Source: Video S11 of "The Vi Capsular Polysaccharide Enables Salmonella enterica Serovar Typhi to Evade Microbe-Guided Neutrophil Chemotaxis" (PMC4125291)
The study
The authors bring bacteria close to single human or mouse neutrophils held on micropipettes, film the cells, and ask whether the bacterial capsule and serum complement affect the neutrophils' chemotactic response.

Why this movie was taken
It belongs to a set comparing neutrophils and serum from wild-type mice and mice lacking complement component C3. Here both the neutrophil and the serum are from wild-type C57BL/6 mice. The bacteria are S. Typhi ΔtviB-vexE, a mutant without the Vi capsule, clumped with rabbit anti-O9 serum. One micropipette (inner diameter 2–3 µm) holds the bacterial clump and a facing one holds the neutrophil; the bacteria are moved gradually towards the cell. Single-panel, greyscale transmitted-light video with no fluorescent marker. A label at top left gives date, clock time, a running counter and a pressure in cm H2O; it is unreadable in the first frame. Frame interval is not stated; no scale bar.

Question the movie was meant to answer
How, if at all, does a wild-type mouse neutrophil in wild-type serum respond when these bacteria are brought near it?

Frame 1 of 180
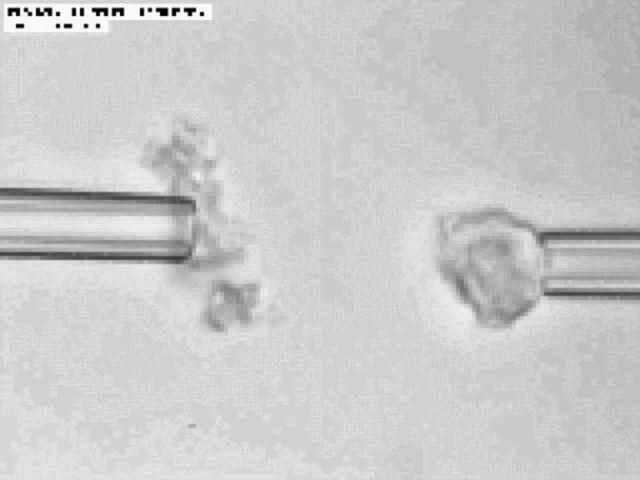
A mouse neutrophil, held by gentle suction, faces a clump of Salmonella Typhi across a gap of more than one cell diameter, so only something diffusing from the bacteria can reach it. Both sit in wild-type serum, where complement proteins can deposit on bacterial surfaces. This strain lacks the Vi capsule, leaving its O9 lipopolysaccharide exposed, and the anti-O9 antibodies that clump it could also recruit complement. C3 cleavage leads on to C5 cleavage; the small fragment C5a diffuses away and is known to activate a G-protein-coupled receptor on neutrophils, driving actin polymerisation on the side where the signal is strongest. Bacterial formyl peptides are another possible attractant, which is why the comparison with C3-deficient animals matters. The experiment asks whether the cell senses the clump before touching it and whether any protrusion points toward it.

The neutrophil is not a resting sphere: its outline is angular, and a paler rim lies outside the granular body, mainly on the side toward the bacteria. This may be an early actin-rich protrusion, but one frame cannot separate a directed response from prior activation by handling. The bacteria form loose aggregates around their pipette mouth, with no contact and no phagocytosis yet.

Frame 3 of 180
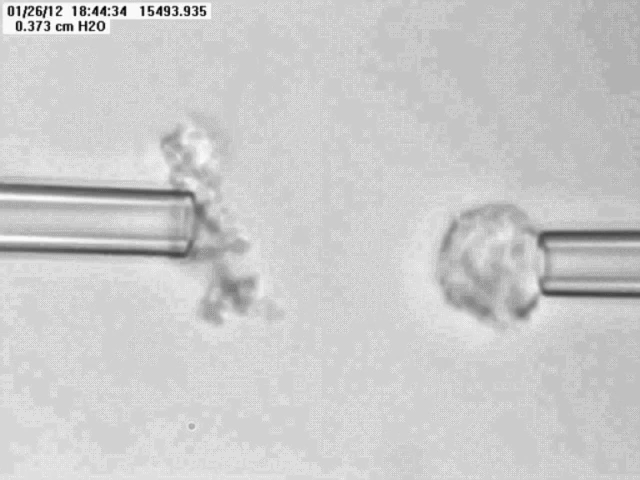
The neutrophil is now close to a resting state: it is nearly round, with a slightly rough surface and a coarse interior of granules and probably nuclear lobes, and it extends nothing toward the bacteria. Its outline holds over the 3 seconds between the two clocked frames, including the small uneven area on the body near its pipette. A rounded shape is what cortical tension produces when actin assembly is not concentrated on one side. The angular outline and pale rim of the opening frame were probably real, because that coarse frame still draws the pipettes faithfully. The cell has therefore rounded up since, as neutrophils can when spontaneous or handling-induced protrusions are withdrawn, though a focus change may exaggerate the difference. The opening clock is unreadable, so the time this took is unknown.

The bacterial clump stays at its pipette mouth, still more than a cell diameter away, with only small changes that fit focusing and handling. Any C5a or formyl peptide gradient reaching the cell is not causing visible polarisation now, probably because it is too weak or too recent. This gives a baseline for judging later protrusions, with the caution that this cell may change shape without a new stimulus.

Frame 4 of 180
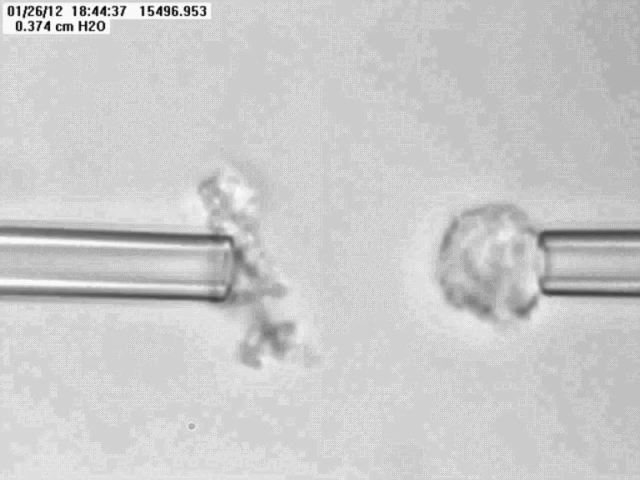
The neutrophil remains unpolarised as the operator brings the bacteria nearer. Over these 3 seconds it stays nearly round and in place, with the same slightly rough margin and no protrusion facing the clump. The bacteria's approach is pipette movement: the whole clump shifts with the mouth that holds it, lining up more closely with the cell, but a gap of more than one cell diameter remains. The aggregates keep their arrangement through the move, as expected if anti-O9 antibody cross-links them firmly.

Bringing the source closer should raise the concentration and steepness of any attractant at the near side of the cell. A small peptide such as C5a can probably diffuse across this gap within seconds, so the lack of response more likely means that the signal is still below threshold, or that receptor signalling has not yet built enough actin to deform the cortex. Three seconds is too short to call the cell unresponsive.

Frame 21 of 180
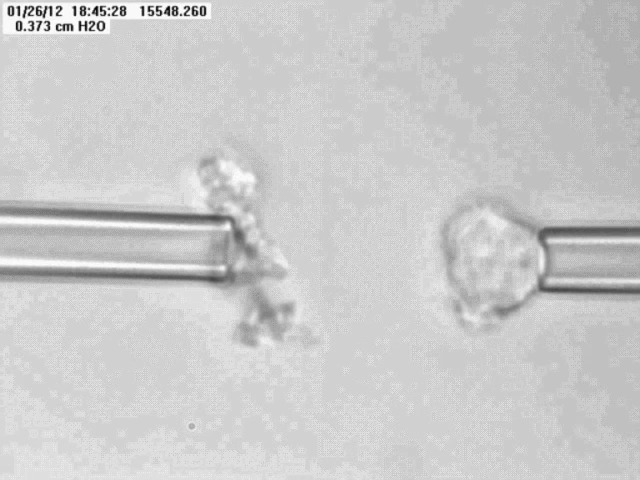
The neutrophil has begun reshaping its cortex without touching the bacteria. Over 51 seconds it loses its round outline: a notch appears low on the margin within about 18 seconds, the side facing the clump then flattens, and its lower corner grows into a blunt lobe. By the end, a pale, ruffled fringe lies outside the granular body there, which fits an actin-rich protrusion that excludes granules. Suction pressure is essentially constant, so pulling by the pipette is an unlikely cause.

The lobe sits on the bacterial half of the cell but points obliquely, more sideways than straight at the clump, so chemotactic aim is not yet established. A shallow gradient of C5a or formyl peptide could produce such imprecise early polarity, as could spontaneous activity or a uniform stimulus. The bacteria remain more than a cell diameter away, and their late sideways shift, made with the pipette, follows the first shape change rather than triggering it.

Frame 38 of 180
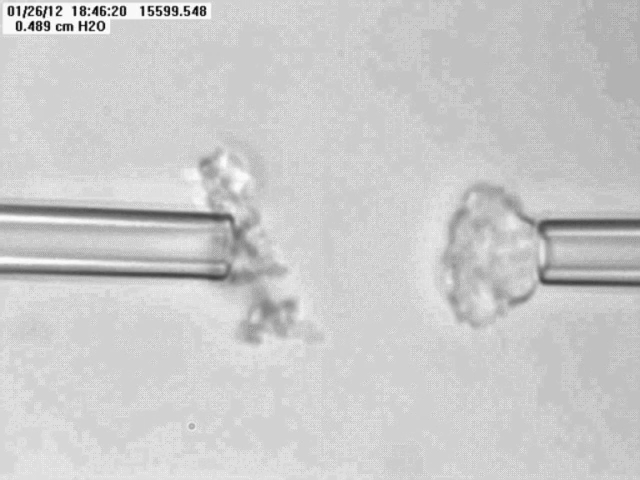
The neutrophil is spreading its protrusive activity from one oblique lobe into a broad front over the half facing the bacteria. Over 52 seconds the pale lobe first swells into a rounded, granule-poor veil, then merges with a finely scalloped margin, while the flanks behind it stay smoother and taper to the holding pipette. This pattern fits many small actin-driven ruffles on one side, although a focus change may sharpen their edges.

The front is only slightly wider across the axis to the clump, by about a twentieth, and has not advanced, so the gap remains about a cell diameter and contact cannot be the stimulus. The change is mainly in the texture of the margin. Its bacterial-side bias makes a diffusible attractant more plausible than the oblique lobe alone did; C5a and formyl peptides remain candidates. The pipette also restrains the rear, so this is not yet proof of gradient sensing.

The pressure reading steps from 0.373 to about 0.487 cm H2O at about 27 seconds. The lobe and the slight widening come before the step, so it did not start the polarity, but the fine scalloping becomes clear only within the next several seconds, so a mechanical contribution to the ruffling cannot be excluded. The bacteria stay essentially still.

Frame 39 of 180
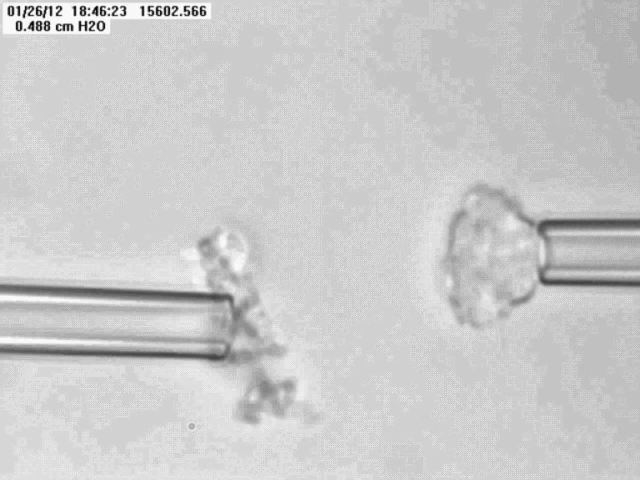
The neutrophil keeps its broad, ruffled front while its possible attractant source is moved sideways. In 3 seconds the operator shifts the bacterial clump by about two-thirds of a cell diameter off the cell's axis, toward the side where the first oblique lobe grew, and slightly farther away. The direction from cell to clump turns by only about 20 degrees. The aggregates travel with their pipette without rearranging. The cell's scalloped bacterial-side margin, smoother flanks and tapered rear hold, and suction is steady, so the cell has not yet responded to the move.

This sets up a useful test of direction sensing. A small peptide such as C5a would probably re-form its gradient across this gap within a second or so, but redirecting actin assembly in neutrophils generally takes longer, often tens of seconds. The unchanged front therefore says little so far. If the cell is reading a gradient from the clump, protrusion should next strengthen at the front corner now nearer the bacteria; if the polarity is spontaneous or set by the pipette holding its rear, it should not follow.

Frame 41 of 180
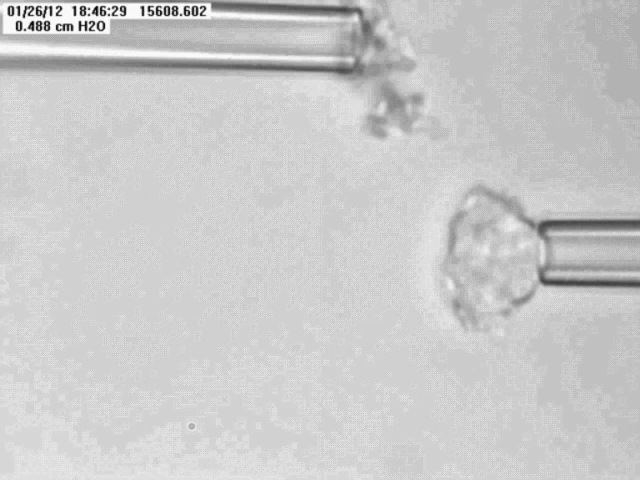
The neutrophil keeps its established polarity while the operator swings the bacteria across its axis to the opposite front corner and brings them closer. Over 6 seconds the nearest aggregates go from more than a cell diameter away to roughly half a diameter, still without contact. The broad ruffled front persists, and the corner where the first lobe grew, now the far one, stays the most ragged and pale. The near corner looks slightly more pointed, too small a change to count as a response.

This replaces the test I set up last time, because the bacteria left that side within seconds. Any C5a or formyl peptide gradient should now be stronger and point at the other corner, though pipette motion may briefly stir it. The lag probably reflects actin networks and polarity signals that outlast their input. If the cell follows the bacteria, protrusion should fade at the old corner and grow at the new one; spontaneous or pipette-imposed polarity should not switch.

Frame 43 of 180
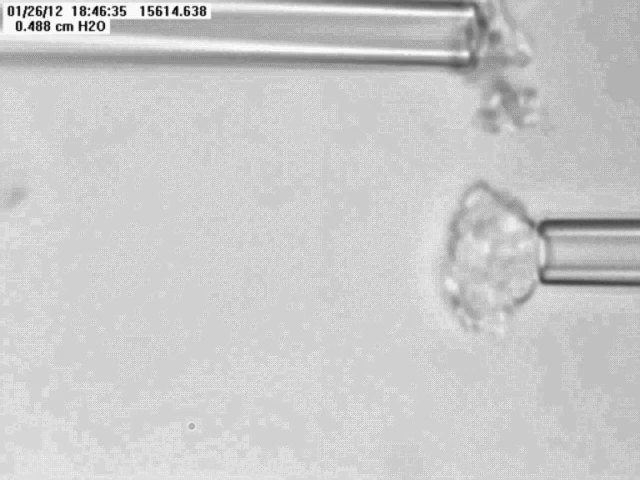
The neutrophil keeps its existing polarity while the operator carries the bacteria around to its flank. Within the first 3 of these 6 seconds the clump passes over the near corner of the cell, then backs up slightly, and it now sits beside the cell, roughly at right angles to the holding pipette and less than half a cell length away. The far corner is still the most ragged and pale, so its old protrusion has not been withdrawn. The near corner remains a smooth, blunt point, and any advance there is no larger than frame-to-frame variation.

This geometry separates the explanations better than before: a C5a or formyl peptide gradient should now point across the cell, while restraint by the pipette still acts along its axis. Growth of the near corner toward the bacteria would therefore favour gradient sensing. With only seconds elapsed, persistence of the old front probably reflects the lag in rebuilding actin rather than insensitivity.

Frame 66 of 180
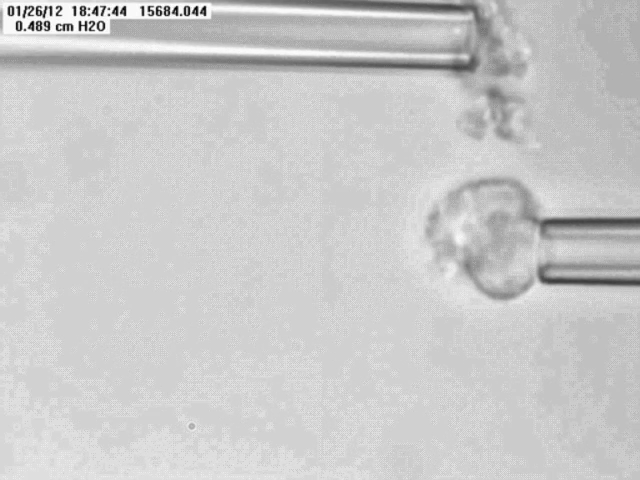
The neutrophil has rebuilt its polarity to follow the bacteria without touching them, passing the test set up by moving the clump to its flank. The side nearest the clump starts to extend within about 12 seconds and keeps advancing for about 50 seconds, by roughly a seventh of a cell diameter. Meanwhile the old ragged corner shrinks from about 12 seconds, is rounded in by about 27, and by 36 seconds that half is smooth. Together these shift the cell body by about a quarter of its diameter toward the bacteria while the pipette still holds it. Suction stays steady, so neither the pipette nor persistence of the old front explains the switch well; sensing of a diffusible gradient does. The attractant, C5a or a formyl peptide, is still unidentified.

Actin assembly has probably shifted to the near side while myosin-driven contraction rounds up the far side. From about 30 seconds the edge facing the clump is a smooth, firm dome, and ruffles gather on the side away from the holding pipette, separated from the far bulge by a notch. In the last 20 seconds the dome gives back about half its advance while that ruffled lobe bulges out. With no surface to grip, rearward cortical flow may be sweeping protrusions off the front, though a wandering front is also possible.

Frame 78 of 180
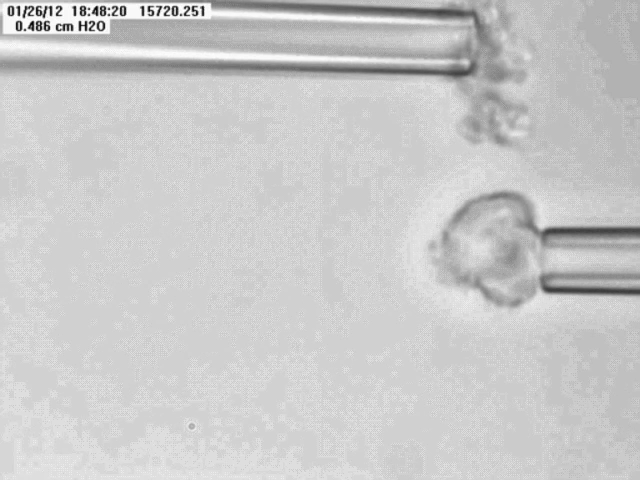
The neutrophil keeps its polarity toward the bacteria, but its cortex now seems to be flowing away from them. Over 36 seconds the side facing the clump becomes a smooth, firmly outlined dome with a pale, granule-poor crescent beneath its edge, as expected of a dense actin-rich cap. The ruffles leave the upper flank and collect low, beside the notch, while the notch shifts toward the far side and the smooth rear bulge shrinks.

This movement favours rearward flow over the wandering front I had left open, since a new front there should extend rather than lose ground. Actin probably keeps assembling in the cap and is carried back, folding excess membrane near a contractile neck; a change of focus could exaggerate the smoothness. The cap makes no net advance, and the gap widens slightly, partly because the holding pipette drifts away. Suction is steady, and there is still no contact. The attractant remains unidentified.

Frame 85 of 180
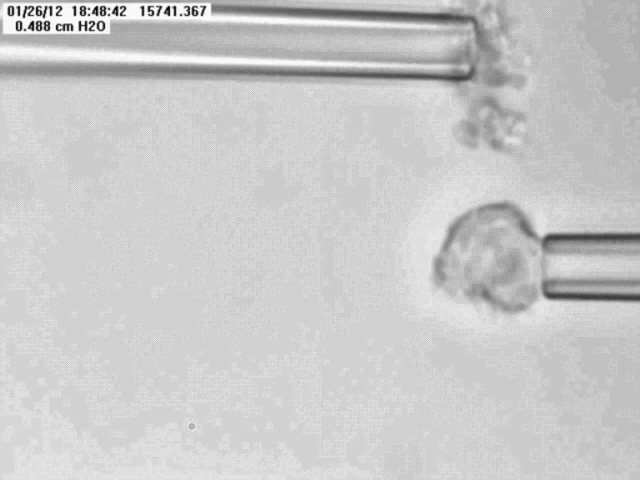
The neutrophil keeps carrying ruffles away from its bacterial side: its dense cap still faces the bacteria, but actin assembly there no longer outpaces contraction and rearward flow. Over 21 seconds the ruffles piled up on the flank away from the holding pipette first draw into a point, then shorten into a compact, dark-edged knob. The notch beside them becomes shallower, and the cap's shoulder near the pipette slopes inward, but the cell as a whole does not become rounder. This continues the rearward transport I described earlier, with the collected folds now being compacted.

The pale crescent beneath the cap narrows as mottled, granular cytoplasm moves closer to its edge, suggesting that the granule-excluding actin layer is thinning, although a focus shift could contribute. The cap also pulls back slightly relative to its pipette. Both pipettes drift together and suction is steady, so neither explains the retreat. Receptor adaptation or a weaker attractant signal could, as could a pause between bursts of protrusion. There is still no contact.

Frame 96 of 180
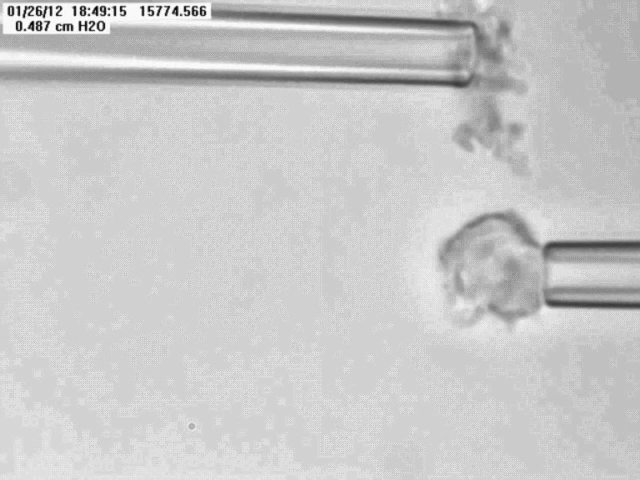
The neutrophil's cortex keeps carrying membrane away from the bacteria, so the cell stays polarised without gaining ground. Over these 33 seconds the compact knob slides a short way down the flank to the corner beside the notch in about 12 seconds. A pale, thin-edged lobe then spreads there, and by the end it is a loose, granule-poor veil on the side opposite the clump. The veil appears along the path the ruffles and knob were already following, so it probably consists of ruffles swept rearward and unfolding where the cortex is less taut, though a new actin-driven protrusion pointing the wrong way is also possible. A short spike appears on the far edge near the end.

The cap facing the bacteria keeps its thick, firm margin, now slightly more angular near the pipette. One bacterial aggregate swings a loose tail toward the cell, probably by tilting, narrowing the gap to roughly a third of a cell diameter. The cap shows no advance in reply, and contact has still not occurred.

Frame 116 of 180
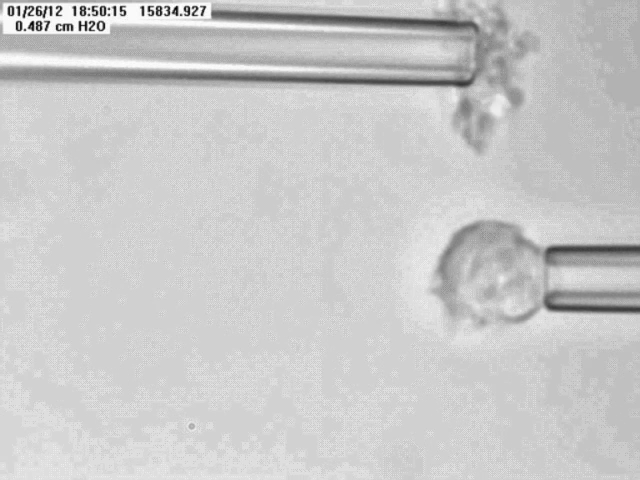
The neutrophil takes in its rear folds and becomes nearly round, but its cortex stays polarised toward the bacteria. Over these 60 seconds the loose veil breaks into small beads and fringes by about 20 to 30 seconds, then mostly disappears as the notch beside it closes. The far edge briefly carries two short spikes, which are gone by about 40 seconds. A new protrusion should have extended, so this favours the veil being ruffles swept rearward, now probably absorbed as contraction tightens the cortex. A fresh bump also forms on the flank away from the holding pipette by about 30 seconds, then drifts away from the bacteria and sharpens into a small spike. It repeats the path of the earlier ruffles, as expected if rearward flow is continuing.

Late in the interval, a broad granule-poor crescent lies beneath the smooth cap and extends around that flank. The earlier narrowing of this layer was therefore not lasting, and actin assembly probably continues there, balanced by rearward flow, although focus affects its apparent width.

The cap still gains no ground. The bacterial tail compacts and tilts away, widening the gap to about half to two-thirds of a cell diameter, but the veil was already breaking up before that retreat, so a weakened signal is unlikely to have started the rounding.

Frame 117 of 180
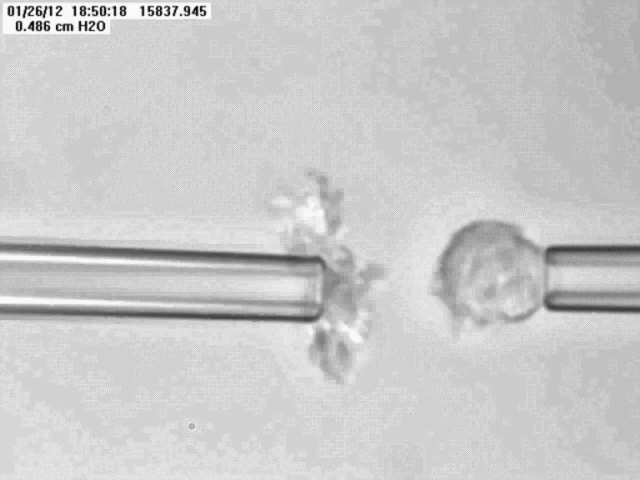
The neutrophil still carries the polarity set by the bacteria's old position, because the operator has just swung the clump from its flank round to the face opposite the holding pipette. Over these 3 seconds the nearest aggregates come to about half a cell diameter away, without contact. The smooth, firm cap still faces where the bacteria were. The small spike and ragged patch, now closest to the clump, have not grown; the spike looks slightly blunter, too little to call a response. Suction is steady, and the antibody-linked aggregates largely keep their arrangement.

A C5a or formyl peptide gradient should now point roughly a quarter-turn away from the cap, so this is a second test of redirection. The earlier switch took tens of seconds, making the present lag expected. A cell following the source should build protrusion opposite its holding pipette while the old cap relaxes. Because the pipette could also favour that axis, the timing of any switch will matter as much as its direction.

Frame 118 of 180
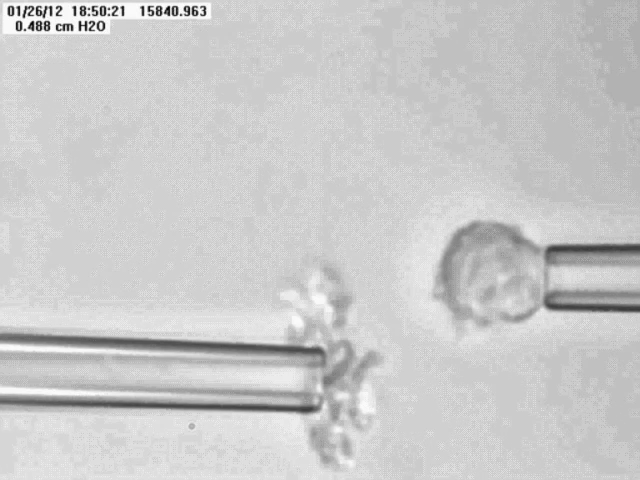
The neutrophil has not changed visibly, but the operator has altered the test again by carrying the bacteria past the holding-pipette axis toward the side opposite the old cap. In 3 seconds the clump moves about four-fifths of a cell diameter sideways, and its nearest aggregates end up farther away, at about two-thirds of a cell diameter. The smooth cap still faces the original source position; the small spike and the ragged patch, which now faces the bacteria, have not grown. Suction is steady.

Any C5a or formyl peptide gradient should now be weaker at the cell but point well over a quarter-turn from the cap, toward what was recently its rear. This is a stricter test than the last one, because the source no longer lies along the axis the pipette could favour. Neutrophils in other work often steer an existing front around rather than convert the rear directly, so the cap might migrate around the margin or a new protrusion might arise at the ragged patch.

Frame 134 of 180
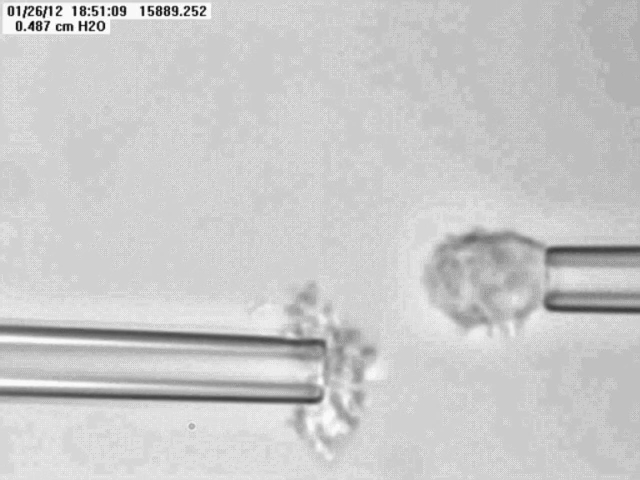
The neutrophil is dismantling its old front and starting to polarise toward the bacteria's new position. Within about 6 to 15 seconds the old cap lowers and begins to slope toward the holding pipette, the small spike and ragged patch smooth away, and a firm-edged crescent now lines the face opposite the pipette. A slight focus shift may sharpen that edge. By about 18 seconds the old cap is flattened, leaving a corner between it and that face, and its margin turns bumpy only after about 30 seconds. From about 18 to 24 seconds the corner and then the whole face bulge out, ending as a pale, granule-poor lobe that lengthens the cell modestly along the pipette axis. Actin assembly has probably weakened beneath the old cap and increased next to it, so the front is steering round the margin rather than arising at the ragged patch.

Short spikes and fringes gather late on the flank toward the clump but nearer the holding pipette, which fits cortical flow away from a new front, although new spikes could also form there.

The bacteria remain just over half a cell diameter away and suction is steady. The timing supports gradient sensing, but the bulge points between the old front and the clump, close to the pipette axis, so redirection is incomplete and the pipette's influence is not excluded.

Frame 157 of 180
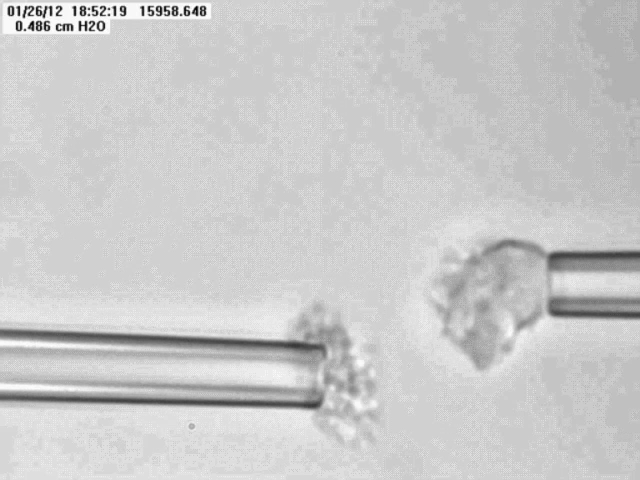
The neutrophil has largely re-aimed its polarity at the bacteria's new position, still without touching them. The pale bulge keeps moving round the margin, and within about 35 seconds the edge facing the clump becomes a flattened, firm cap, while pale fringes gather at the end of it next to the old front. That old front draws in further and becomes a smooth, rounded shoulder beside the holding pipette, opposite the clump: probably a rear shaped by myosin tension.

Over the last 25 seconds the new front turns ragged. Small beads and spikes multiply at the end nearest the old front, while the other end extends a granular, pointed lobe. The lobe points across the pipette axis rather than straight at the clump, so it may be protrusion deflected by cortical flow, as in the earlier cap, or an overshoot in steering.

Bacterial aggregates compact but stay roughly 0.6 of a cell diameter away, and suction is steady. A second switch after a second move makes pipette-imposed polarity unlikely and strengthens gradient sensing, although C5a and formyl peptides remain indistinguishable here.

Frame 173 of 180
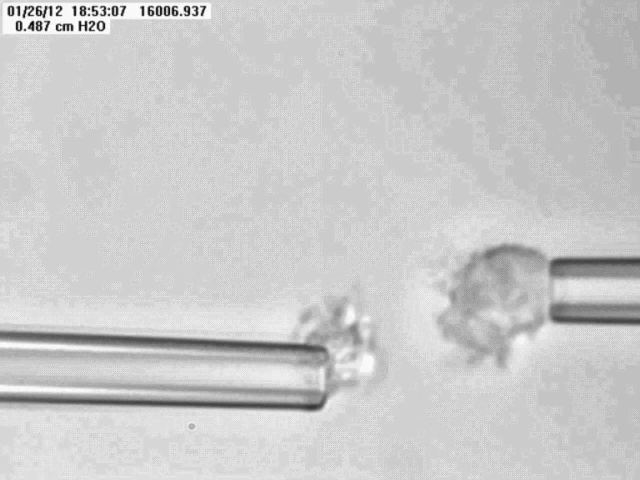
The neutrophil keeps its polarity toward the bacteria, but its front now consists of many short protrusions instead of one large lobe. Over these 48 seconds the pointed lobe blunts and notches within about 10 to 15 seconds, then shortens and breaks into beads and fringes by about 25 to 30 seconds. Ragged projections persist across the bacterial half, while the shoulder beside the holding pipette opposite the clump stays smooth and rounded. The lobe never grew much further, which argues against steering overshoot and fits ruffles swept aside by cortical flow and then resorbed, much as the earlier veil broke up. New actin bursts probably keep renewing the fringe, though the cell gains no net ground.

The aggregates creep around their pipette mouth toward the cell's axis, leaving a gap of roughly half a cell diameter or slightly more. The lobe was already blunting early in that shift, so this is not a clean third redirection test. Sustained activity without contact still points to a diffusible attractant, whose identity needs the C3-deficient comparison.

